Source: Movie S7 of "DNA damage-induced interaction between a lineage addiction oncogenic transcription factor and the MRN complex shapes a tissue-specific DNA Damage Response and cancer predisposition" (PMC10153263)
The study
The authors use melanoma and other human cell lines to ask whether MITF, a transcription factor of the melanocyte lineage, has a role in the response to DNA damage. One method is laser microirradiation (LMI): a 750 nm laser damages DNA along a defined line in the nucleus of a living, Hoechst-sensitised cell, which is then filmed by confocal microscopy.

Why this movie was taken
It compares normal MITF with three mutants. Four panels, left to right as labelled: MITF WT, S325A (cannot be phosphorylated at residue 325), S325E (mimics phosphorylation there) and E318K (a human germline variant that prevents efficient SUMOylation at K316). Each shows 501mel human melanoma cells stably expressing that GFP-tagged MITF; green is GFP-MITF. The irradiated line is not marked in the frames shown. The printed clock gives time after LMI, apparently min:s, from 00:38 to 10:25 in the usable frames. No scale bar is visible.

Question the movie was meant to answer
How does the GFP-MITF signal, at and away from the irradiated line, behave over time after laser damage, and does it differ between the four versions?

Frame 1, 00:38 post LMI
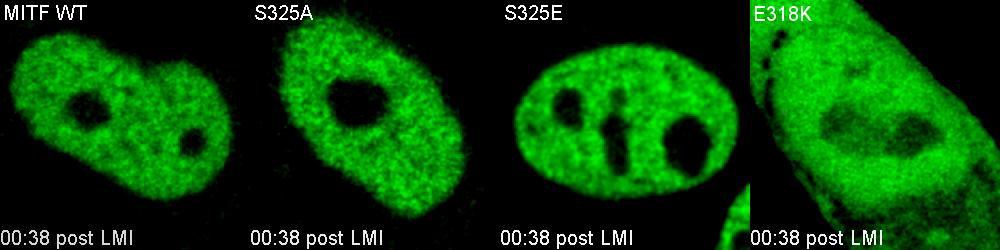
MITF is a basic helix-loop-helix leucine zipper transcription factor that binds E-box-type motifs as a dimer and drives melanocyte-lineage genes. This first image most probably shows its resting distribution just before the laser hit: the study's companion films open with a few frames stamped with negative times, and the 00:38 here seems to have lost its minus sign. In other work, PARP1-dependent factors gather on laser lines within seconds, and some transcription factors follow. The experiment asks whether MITF does, and whether residue 325 phosphorylation or K316 SUMOylation changes it.

GFP-MITF fills the nucleoplasm of the WT, S325A and S325E cells in a fine mottle, probably a mixture of mobile and chromatin-bound protein. It is largely absent from the dark rounded compartments, most likely nucleoli. The E318K cell also holds abundant MITF in its cytoplasm, so its nucleus stands out poorly. 14-3-3 binding can retain MITF in the cytoplasm, but E318K alone did not shift MITF between compartments in another melanoma line [PMC11467436], so expression level or cell state may matter more here.

No nucleus shows a stripe of gained or lost MITF, which gives a baseline.

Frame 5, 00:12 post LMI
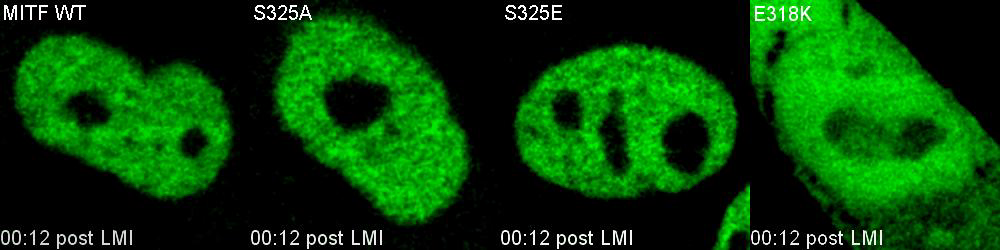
The system has passed through the damage itself: the clock runs down to zero and then up to 12 s, so the countdown values almost certainly lack a minus sign.

MITF begins to gather on the damaged chromatin at once in E318K. A straight zone across the nucleus beside the nucleolar pair steps up by about 9% against its surroundings in the first image after the hit, well beyond the scatter before it, though the large cytoplasmic pool makes it hard to see by eye. A sudden step could include some laser-converted Hoechst, which emits like GFP in other work [PMC6392149]. WT shows at most the faint beginning of a line between its two nucleoli. S325A and S325E keep their nucleoplasmic mottle and their exclusion of MITF from the probable nucleoli.

The small MITF-poor patches beside the S325A nucleolus already existed before the hit, so damage did not create them. The S325A nuclear section widens by about 6% across the hit, probably through flattening or a focal shift. The S325E nuclear edge shows a new shallow notch, which one frame cannot tie to damage.

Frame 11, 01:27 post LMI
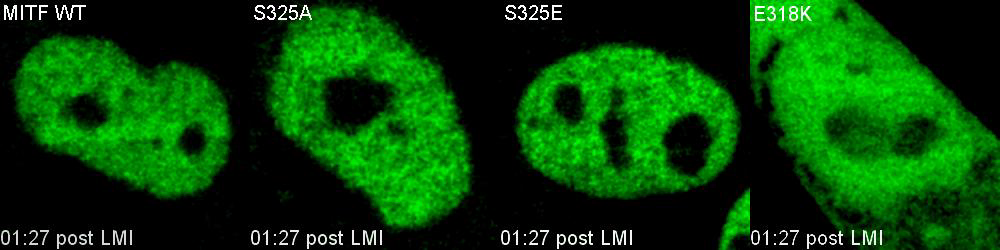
MITF is being captured along the laser track in WT within half a minute. By 25–50 s a straight MITF-rich band crosses the WT nucleus between its two nucleoli, and by about one minute it stands some 10–15% above its pre-damage contrast with the neighbouring nucleoplasm. Single images half hide it in the mottle, but it holds its line from one time point to the next. E318K keeps the weaker gain that appeared at once, along a straight line beside its nucleolar pair.

Capture over tens of seconds is compatible with early damage signalling. In other work GFP-PLK1, which binds the PARP product poly(ADP-ribose), reaches damage stripes within 20 s and peaks at 5 min [PMC8287952]. In this study's companion films, untreated WT nuclei also form lines within the first minute, whereas the single cell given a DNA-PK inhibitor forms none, so MITF may need a DNA-PK-dependent step.

S325E shows only a hint of gain beside its central MITF-poor body, and S325A no lasting line. S325A's nucleus still expands and changes outline, probably through ordinary movement or flattening.

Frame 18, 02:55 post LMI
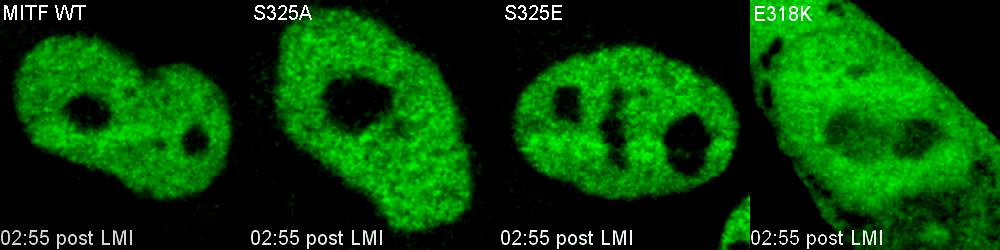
MITF is now held on damaged chromatin in three of the four cells. WT keeps its straight band between the nucleoli at about its highest contrast. In S325E, MITF builds up clearly from about two minutes in patches on both sides of the central MITF-poor body. The patches line up across the nucleus and break only at that body and the large probable nucleolus, as expected if a straight laser track is drawing MITF from the nucleoplasm. A faint MITF-positive thread begins to enter the large nucleolus on the same line.

The S325E line strengthens more slowly than WT's. This need not come from the mutation, because an untreated S325E cell in a companion film forms its lines within the first 20–40 s. Local chromatin changes and dose at the track could set the pace.

S325A shows only shifting mottle, which hints that phosphorylation at 325 favours retention, but one cell cannot establish that. A stripe as strong as WT's would probably have shown; a weaker one could hide. In E318K, the weak straight gain beside the nucleoli persists against the bright cytoplasm.

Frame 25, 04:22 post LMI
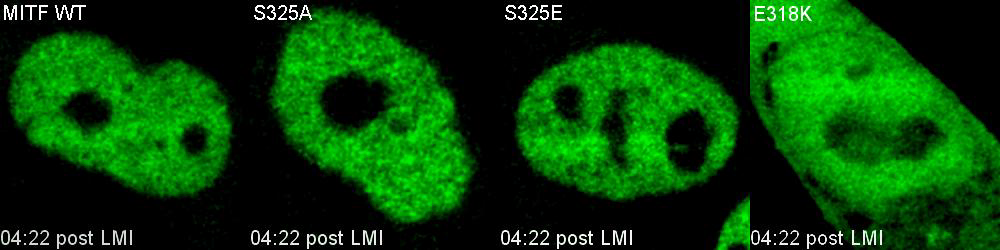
MITF recruitment reaches its strongest level in S325E. The MITF-rich patches flanking the central body brighten against their surroundings until about 04:00–04:30 and keep their positions, as expected when release comes to balance capture. A thin MITF-positive thread now runs into the large probable nucleolus on the same line, and the central MITF-poor body begins to fill and narrow exactly where the line crosses it. This strengthens the case for a straight damage track crossing the nucleus: MITF may be binding damaged chromatin within or over these compartments, although a chromatin strand drifting into focus or a laser-induced fluorescent product could look similar.

In WT, the band between the nucleoli has stopped gaining and loses a little contrast, but it is still a continuous line. Capture there may already be giving way to slow release.

S325A still forms no lasting stripe. Its small MITF-poor patch becomes rounder and better defined, probably a minor nucleolus moving into focus. In E318K, the MITF-rich zone is a straight band beside the nucleoli that holds its gain and may just be starting to strengthen.

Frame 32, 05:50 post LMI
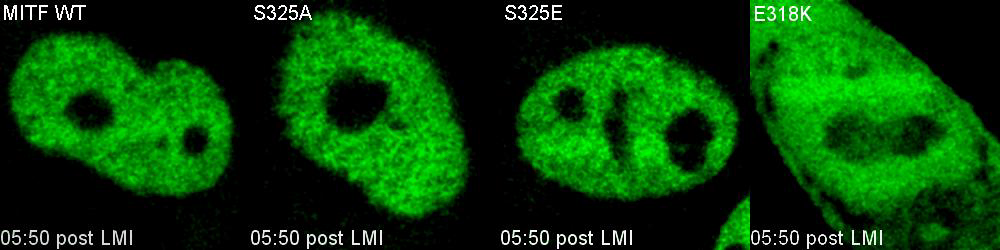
MITF accumulation on the track strengthens in E318K while it weakens in WT. In E318K, the band beside the nucleolar pair now stands out as a straight stripe across the nucleus, because the rest of the nucleoplasm dims while the band stays bright. Net capture from the nuclear pool would do this, although bleaching of unprotected, mobile MITF could contribute. The band ends at the nuclear border, which argues against overlying cytoplasm.

In S325E, the patches flanking the central body hold their positions, consistent with continued exchange at a plateau. The thread inside the large probable nucleolus looks weak at 05:50, but it is as bright in neighbouring time points, so this is flicker.

WT still carries its line between the nucleoli, with roughly half of its earlier gain left, so its MITF seems to leave the track faster. S325A shows none. If representative, blocking SUMOylation at K316 may prolong MITF retention, and phosphorylation at S325 may favour it, perhaps through altered partners. S325A's shifting outline probably reflects nuclear motion.

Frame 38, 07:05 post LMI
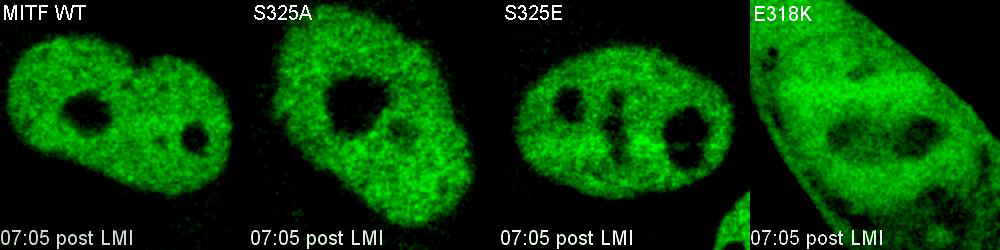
MITF remains held on a line across the E318K and S325E nuclei seven minutes after damage. The E318K band approaches its highest contrast, while S325E shows no further gain, so capture and release there look roughly balanced. In S325E, the thread in the large probable nucleolus is still present and at 07:05 reaches well into it, in line with the flanking MITF-rich patches. MITF also keeps filling the central MITF-poor body where the line crosses it, so the body is pinched at that level, although slow drift through the focal plane could add to this.

In E318K, the band stays straight and keeps its place. A faint nuclear edge now seems to lie beyond it, which would put the band inside the nucleus and makes a cytoplasmic overlap less likely.

WT's line has faded to a weak, slightly tilted band, so its extra MITF is being lost while the mutants keep theirs. S325A shows none. Its MITF-poor patch enlarges as the nuclear section grows by about a tenth, probably a minor nucleolus entering focus rather than expulsion of MITF from damage.

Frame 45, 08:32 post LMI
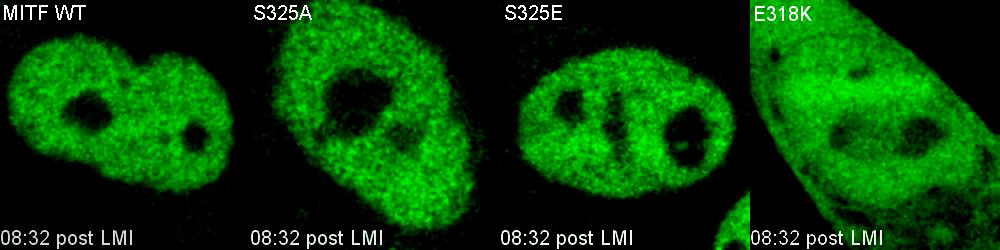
MITF stays concentrated on the probable damage track in E318K and S325E, and neither cell gains or loses much of it over this interval. In E318K, the straight band keeps its position and contrast beside the nucleolar pair. A faint curved nuclear edge is again visible beyond it, which strengthens the case that this MITF is nuclear. So steady a band suggests a lasting set of binding sites, although individual molecules may still be exchanging.

In S325E, the MITF-rich patch beside the large probable nucleolus persists. The thread inside that nucleolus contracts into a short bar and separates from the rim without dimming, so MITF is still held there. The central body remains narrowed and partly filled on the same line.

WT keeps only a weak remnant of its line near the smaller nucleolus, and S325A still shows no convincing stripe. S325A's small MITF-poor patch deepens until about 08:07 and then partly refills. This reversal fits a minor nucleolus moving through the focal plane better than progressive expulsion of MITF from damage. E318K's smaller nucleolus also begins to shrink and fill.

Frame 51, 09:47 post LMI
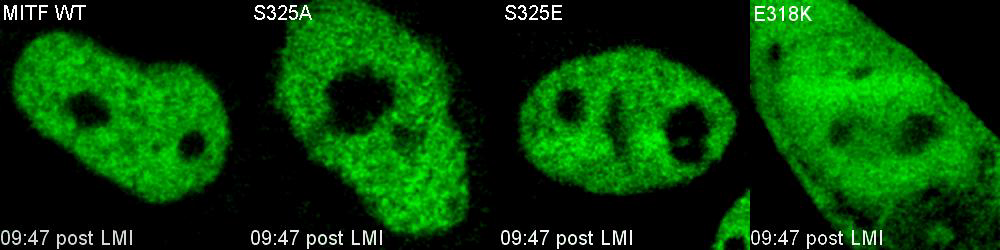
MITF remains concentrated on the probable damage track in E318K and S325E almost ten minutes after the laser hit, with no steady gain or loss. E318K's band keeps its line across the nucleus even as one of the two nucleoli beside it shrinks and fills with MITF signal, while the other stays dark. The band therefore does not depend closely on one exact optical section. In S325E, the MITF-rich patch beside the large probable nucleolus persists, and the short bar inside that nucleolus keeps its brightness on the same line. Local capture still seems to balance release, though bulk intensity cannot measure exchange.

The WT nucleus changes abruptly between 09:35 and 09:47: its upper indentation flattens, its outline tilts and its larger nucleolus shrinks. A jump this sudden after a nearly stable minute suggests cell movement or a focal shift. The weak remnant of WT's line disappears with it, so this last loss cannot be read as release of MITF. S325A shows no stripe, and its MITF-poor patch shrinks again, as expected for a minor nucleolus leaving focus.

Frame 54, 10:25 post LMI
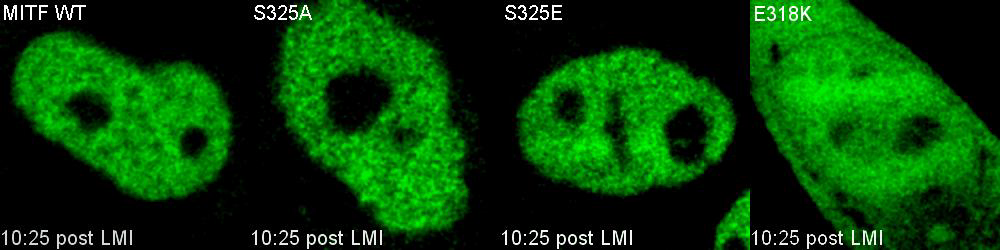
MITF is still held on the probable damage track in E318K and S325E at 10:25, so their response is sustained to the end of the movie. In E318K the band keeps its line and most of its contrast, and the curved nuclear edge beyond it again supports a nuclear location. In S325E the MITF-rich patch beside the large probable nucleolus persists, and so does the short bar inside it, although what MITF binds there remains unproven.

WT settles after its abrupt shift without its former line, and S325A still forms none. S325A's small MITF-poor patch only changes shape.

Most MITF stays spread through the nucleoplasm in every cell, so only a minor fraction is captured. In E318K, the nucleoplasm away from the band has dimmed by roughly 11–16% since before damage while the band has brightened slightly, which fits net transfer to the track but also some bleaching. Recruitment in WT, S325E and E318K but not S325A suggests that S325 phosphorylation may help capture, and that loss of K316 SUMOylation may prolong it. With one cell per version and unequal expression, this remains a hypothesis; replicates and FRAP could test retention.

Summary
MITF is a nuclear transcription factor. In these melanoma cells, most of it fills the nucleoplasm and stays out of probable nucleoli, and the E318K cell also holds a large cytoplasmic pool. The first 00:38 frame almost certainly precedes irradiation, because the clock then counts down to zero. After the hit, three versions gather on a straight line across the nucleus. E318K steps up weakly within 12 s and then strengthens to a plateau at about 6–7 min that lasts to 10:25. WT forms a line by 25–50 s, peaks at about 1–2 min, declines slowly to a weak remnant by about 7 min and loses that when the nucleus shifts at 09:47. S325E shows a hint within the first minute, clear aligned patches from about two minutes, a peak near 04:00–04:30 and persistence to the end. S325A forms no convincing line.

Capture over tens of seconds is compatible with early damage signalling. In companion films, a cell given a DNA-PK inhibitor forms no clear WT line and one given a PARP inhibitor forms a weaker one. A stable band fits balanced capture and release, but the movie cannot measure exchange. Only a minor fraction of MITF visibly relocates.

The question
The movie answers this partly. MITF is enriched weakly, by roughly 10–25% relative to its pre-damage contrast, on a probable laser track in WT, S325E and E318K. WT's gain comes early and wanes; those of S325E and E318K last to 10:25. S325A shows no convincing gain or loss, although a stripe below about 10% could hide in its mottle and changing outline. Away from the bands, MITF keeps its overall pattern, but E318K's undamaged nucleoplasm dims by roughly 11–16%, through transfer to the track, bleaching or both. The versions therefore appear to differ: phosphorylation at S325 may help capture, and E318K may prolong it. S325E's slow rise is probably not a property of the mutant, since a companion S325E cell responds within 20–40 s. The unmarked line, one irradiated cell per version, unequal expression, focus drift, E318K's bright cytoplasm and possible Hoechst photoconversion [PMC6392149] prevent a firm ranking. Line-profile measurements across many cells are needed.

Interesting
1. An MITF-positive thread enters S325E's large probable nucleolus on the laser line from about two to three minutes. It later contracts to a short bar that stays bright to the end, and the central MITF-poor body is pinched and filled on the same line. MITF might bind damaged nucleolar chromatin, but drifting chromatin or a laser-induced product could look similar. Its position and persistence are fairly clear; its nature is not. Z-stacks with a nucleolar marker, γH2AX staining and a GFP-only control would test it.

2. Some MITF-poor bodies shrink: one E318K nucleolus shrinks and fills from about 08:07, and S325E's central body loses about 40% of its area over the movie. Damage can reorganise nucleoli in other work, but focus drift is at least as likely. The change is clear; its cause is uncertain. Three-dimensional imaging of a nucleolar marker, with unirradiated controls, would separate these.

3. E318K alone shows abundant cytoplasmic MITF, already before damage. In another melanoma line E318K alone did not change MITF's localisation [PMC11467436], so overexpression or cell state may explain this better than the mutation. The observation is secure, but its link to the mutation is weak. Nuclear-to-cytoplasmic ratios in many expression-matched cells, with and without an export inhibitor, would test it.

